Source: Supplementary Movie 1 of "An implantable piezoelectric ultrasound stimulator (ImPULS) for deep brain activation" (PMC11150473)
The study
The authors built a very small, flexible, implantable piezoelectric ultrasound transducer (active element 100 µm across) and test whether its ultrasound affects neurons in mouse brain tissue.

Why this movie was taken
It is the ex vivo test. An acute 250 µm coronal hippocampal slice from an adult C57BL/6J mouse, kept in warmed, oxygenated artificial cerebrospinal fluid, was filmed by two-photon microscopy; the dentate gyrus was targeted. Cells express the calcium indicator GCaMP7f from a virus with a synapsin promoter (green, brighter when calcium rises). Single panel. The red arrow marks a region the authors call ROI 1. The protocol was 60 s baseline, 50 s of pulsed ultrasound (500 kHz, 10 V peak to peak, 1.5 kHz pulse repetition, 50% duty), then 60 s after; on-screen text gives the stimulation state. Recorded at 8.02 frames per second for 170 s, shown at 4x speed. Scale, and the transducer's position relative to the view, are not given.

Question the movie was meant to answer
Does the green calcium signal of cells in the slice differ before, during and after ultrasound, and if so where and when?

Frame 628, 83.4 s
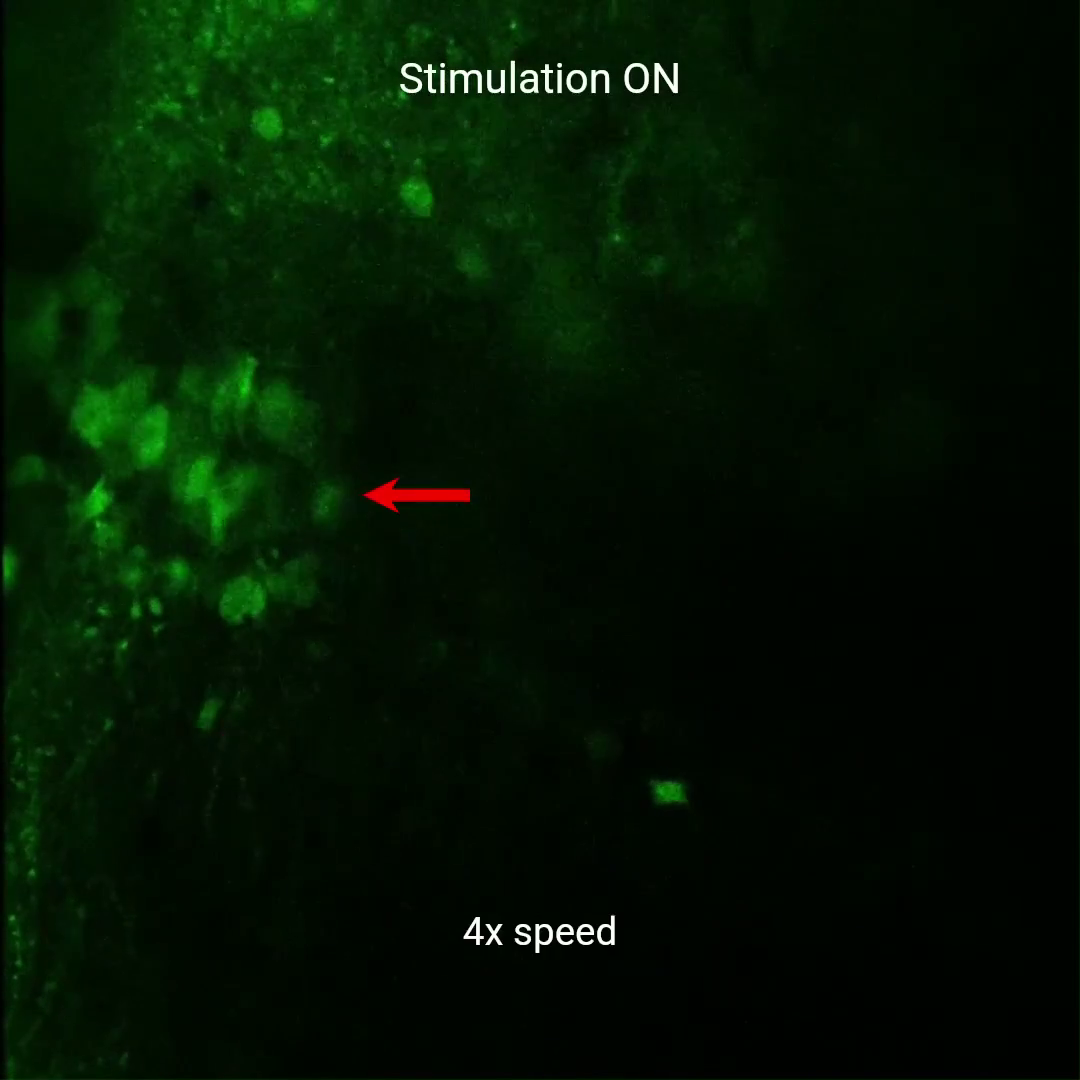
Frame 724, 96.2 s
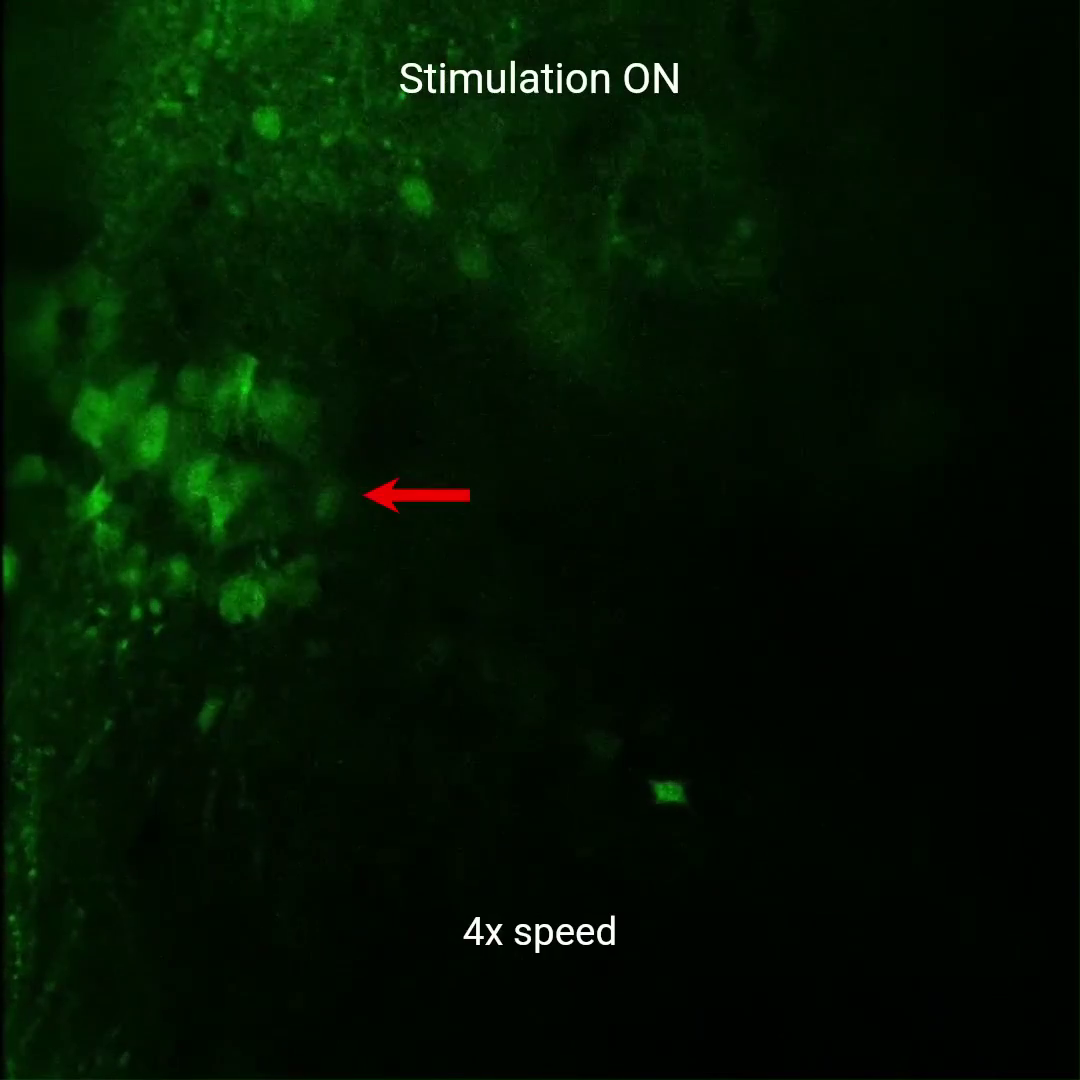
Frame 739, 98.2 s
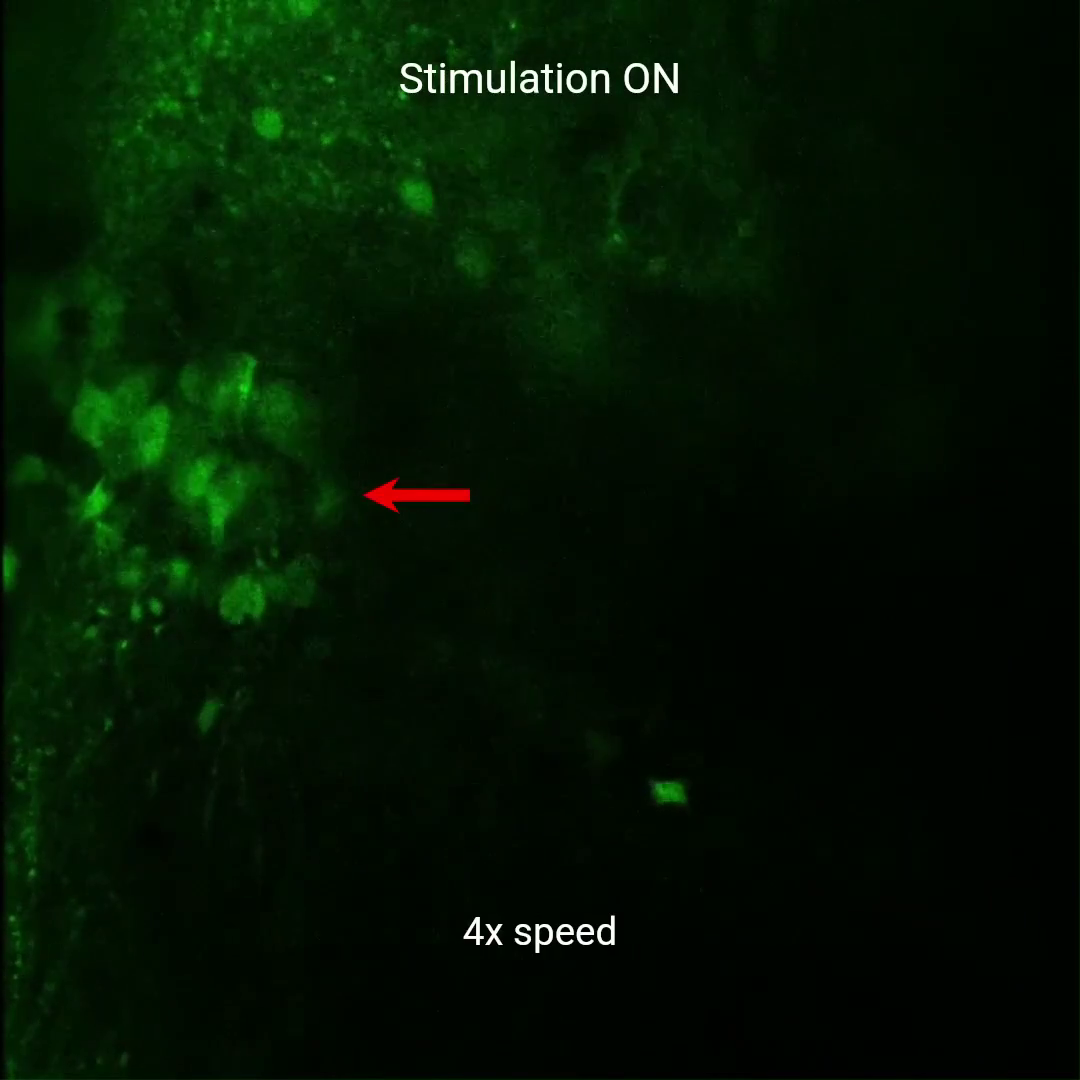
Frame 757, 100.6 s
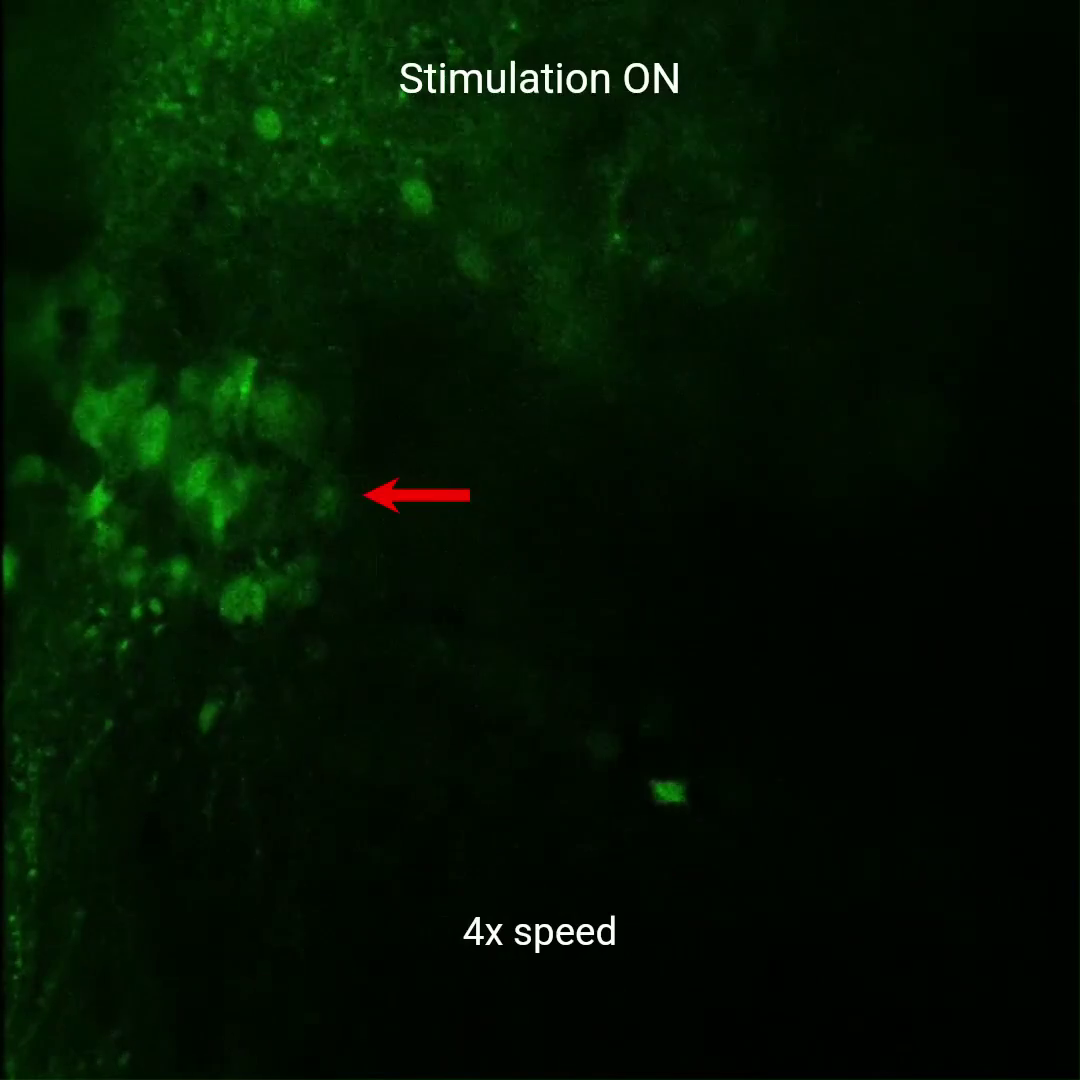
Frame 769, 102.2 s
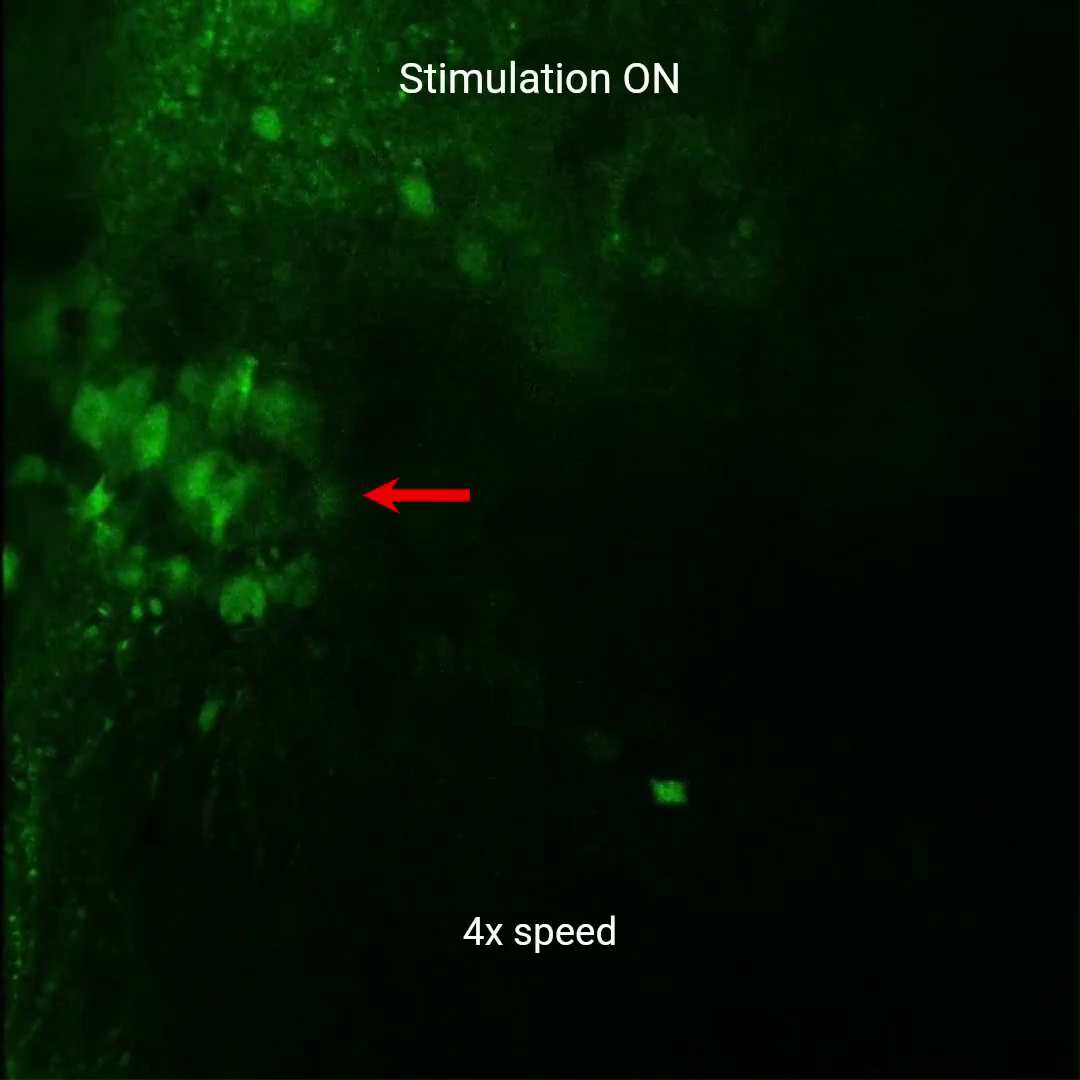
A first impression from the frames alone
The signal relaxes to a plateau during pulsing, ignores switch-off and decays over about a minute. Seen: the cell loses about a third of its rise by 91 s while pulses continue, stays near 60% above rest to about 105 s, shows no step at about 110 s, reaches half its peak rise near 124 s and is still just over 20% above rest at the end. Known: GCaMP7f clears a short load in seconds at most. Inference: the stimulus does not hold the signal up moment by moment. The shape suggests a triggered, self-sustaining state: a persistent conductance, continued firing, store-operated entry, or mitochondria loading calcium during the peak and releasing it slowly. Injury-type calcium overload with partial recovery is another option.

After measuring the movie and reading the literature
One cell's calcium signal outlasts the ultrasound
One cell in a mouse brain slice brightened about 15 s after ultrasound began, sagged while the ultrasound was still on, showed no quick change when it was switched off, and faded over more than a minute; the paper already plots this trace, and one cell in one run cannot say why it happened.

What is missing comes first: there is one cell, one event, one run, no sham and no varied pulse duration. Cause and mechanism are therefore untested.

What is seen is solid. The cell at the arrow tip is flat through baseline and the first 14-16 s of ultrasound, rises over about 10 s to roughly twice resting brightness at 84.5 s, then loses 28% of that rise by 91 s while pulses continue. It is nearly flat until about 103 s, already falling before switch-off, half down near 123 s and still a quarter up at the end. It stands alone: of 121 bright spots, it is the only one rising more than 30% during ultrasound, although the paper draws the neighbouring cluster inside the stimulated region too.

At switch-off there is no step and no faster local decay (kink +0.40 %/s, placebo scatter 0.60). Simulated decays of 20 s or less would have shown; 40 s would not. One result goes the other way: the fitted time constant is 103 s before and 66 s after switch-off, unlikely for a single exponential (p about 0.02). So 'ignores switch-off' holds only for fast effects.

It is not an imaging fault. The ring around the cell, the cluster, drift, clipping and the shape of the glow were checked.

The likeliest reading is a slow calcium plateau or overload in this cell. Indented cultured neurons make plateaus about 42 s wide; this event is about 43 s wide at half height. GCaMP7f clears in seconds or less (established knowledge), so calcium probably stayed high. Whether ultrasound started it is open. The paper's ROI 2 was already climbing before ultrasound, though the greater part of its patch's rise came later. No spot exceeded 10% in baseline, which mildly favours a trigger; the 15 s delay and single responder do not. Continued firing, store entry, mitochondrial release, glial transmitter and injury cannot be told apart.

The source paper plots the entire trace in Supplementary Fig. 18c, with the same shoulder, absence of a step, half time and end level. Its text gives the delay and rise but not the persistence. The nearest other paper opened is PMC10673841. What is left is an undiscussed feature of a published trace, worth a sham-controlled repeat with different pulse durations, and low in interest as a finding.

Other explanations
1. Spontaneous slow event or stressed-cell overload that happened to fall in the ON period. For: 15 s delay; only 1 of 121 spots, although the paper draws the whole neighbouring cluster inside the 'region stimulated'; no sham; ROI 2 was rising before ultrasound (box 50 to 60 units by 50-60 s; patch 36 to 40 from 20-30 s to 50-60 s); slices carry trauma-loaded neurons (neonatal). Against: 60 s of flat baseline, 0 of 121 spots above 10% in baseline, partial recovery, and most of the ROI 2 patch's rise (40 to 62) came after ultrasound began. About 40%, overlapping with the best explanation.
2. Activity held up by ultrasound and ending with it. Against: relaxation during pulses, no fast change at 110 s, detectable down from 20 s. Under 5% for a fast version; a slow release from drive (40 s or more) cannot be excluded, about 10%.
3. Lingering indirect effect (heat, bubbles, fluid movement, transmitter from glia, which the authors allow). Would blur the off edge; but relaxation occurs with pulses on, and neighbours hardly change. About 10-15%.
4. Movement or focus change. The square brightens steadily by about 40% and fine detail falls 9% smoothly, but neither has an event at 75-85 s; ring, cluster and shape are steady. About 3%.
5. Slow nuclear or glial signal. Cell type and compartment are not established. About 10%. Display saturation is excluded.

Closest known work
PMC11150473 (opened; source): same trace plotted, persistence not discussed.
PMC10673841 (opened; nearest other): pressing one cultured cortical neuron evokes slow calcium plateaus, 41.7 s wide, through mechanosensitive and L-type channels, independent of action potentials. Same: slow single-cell plateau; this event is about 43 s wide at half height, though the width definitions may differ. Differs: pipette, culture, jRCaMP1b, spread to about a third of neighbours, many trials. Left as new: only that one cell in an ultrasound-exposed adult slice shows a similar shape, already plotted.
PMC8789820 (opened): ultrasound calcium build-up in cultured neurons; about 200 ms delay, pulses up to 500 ms, 20 s intervals to allow return to baseline.
PMC8979621 (opened): leech neurons, depolarisation outlasting ultrasound, spikes tens of ms after the end; voltage.
PMC4689513 (opened; commentary): slow calcium decay through reversed sodium-calcium exchange, minutes of firing in olfactory mitral cells; no ultrasound.
PMC11232372 (opened): slice trauma gives calcium-loaded neurons; neonatal cortex, standing overload.
PMC12045362 (opened in part): jGCaMP7f kinetics; the passages seen gave a 13.7 ms rise, no decay number used here.
PMC7973721 (abstract opening only): 40 s ultrasound, excitability over hours.

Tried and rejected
Drift, local background, clipping and duplicate frames do not explain the trace. A two-line fit from 91 s breaks best near 133 s, not 110 s, and improves little on a straight line. I first set aside the shorter time constant after 110 s; a resampling test gives p about 0.02, so I now report it as evidence against full independence from switch-off. I first used ROI 2 as proof of untriggered change; only part of its rise precedes ultrasound, so that is narrowed. The earliest light (76-79 s) is broader and about 6 px off the later centroid; low signal, not interpreted. Literature searches found no direct match in slices.

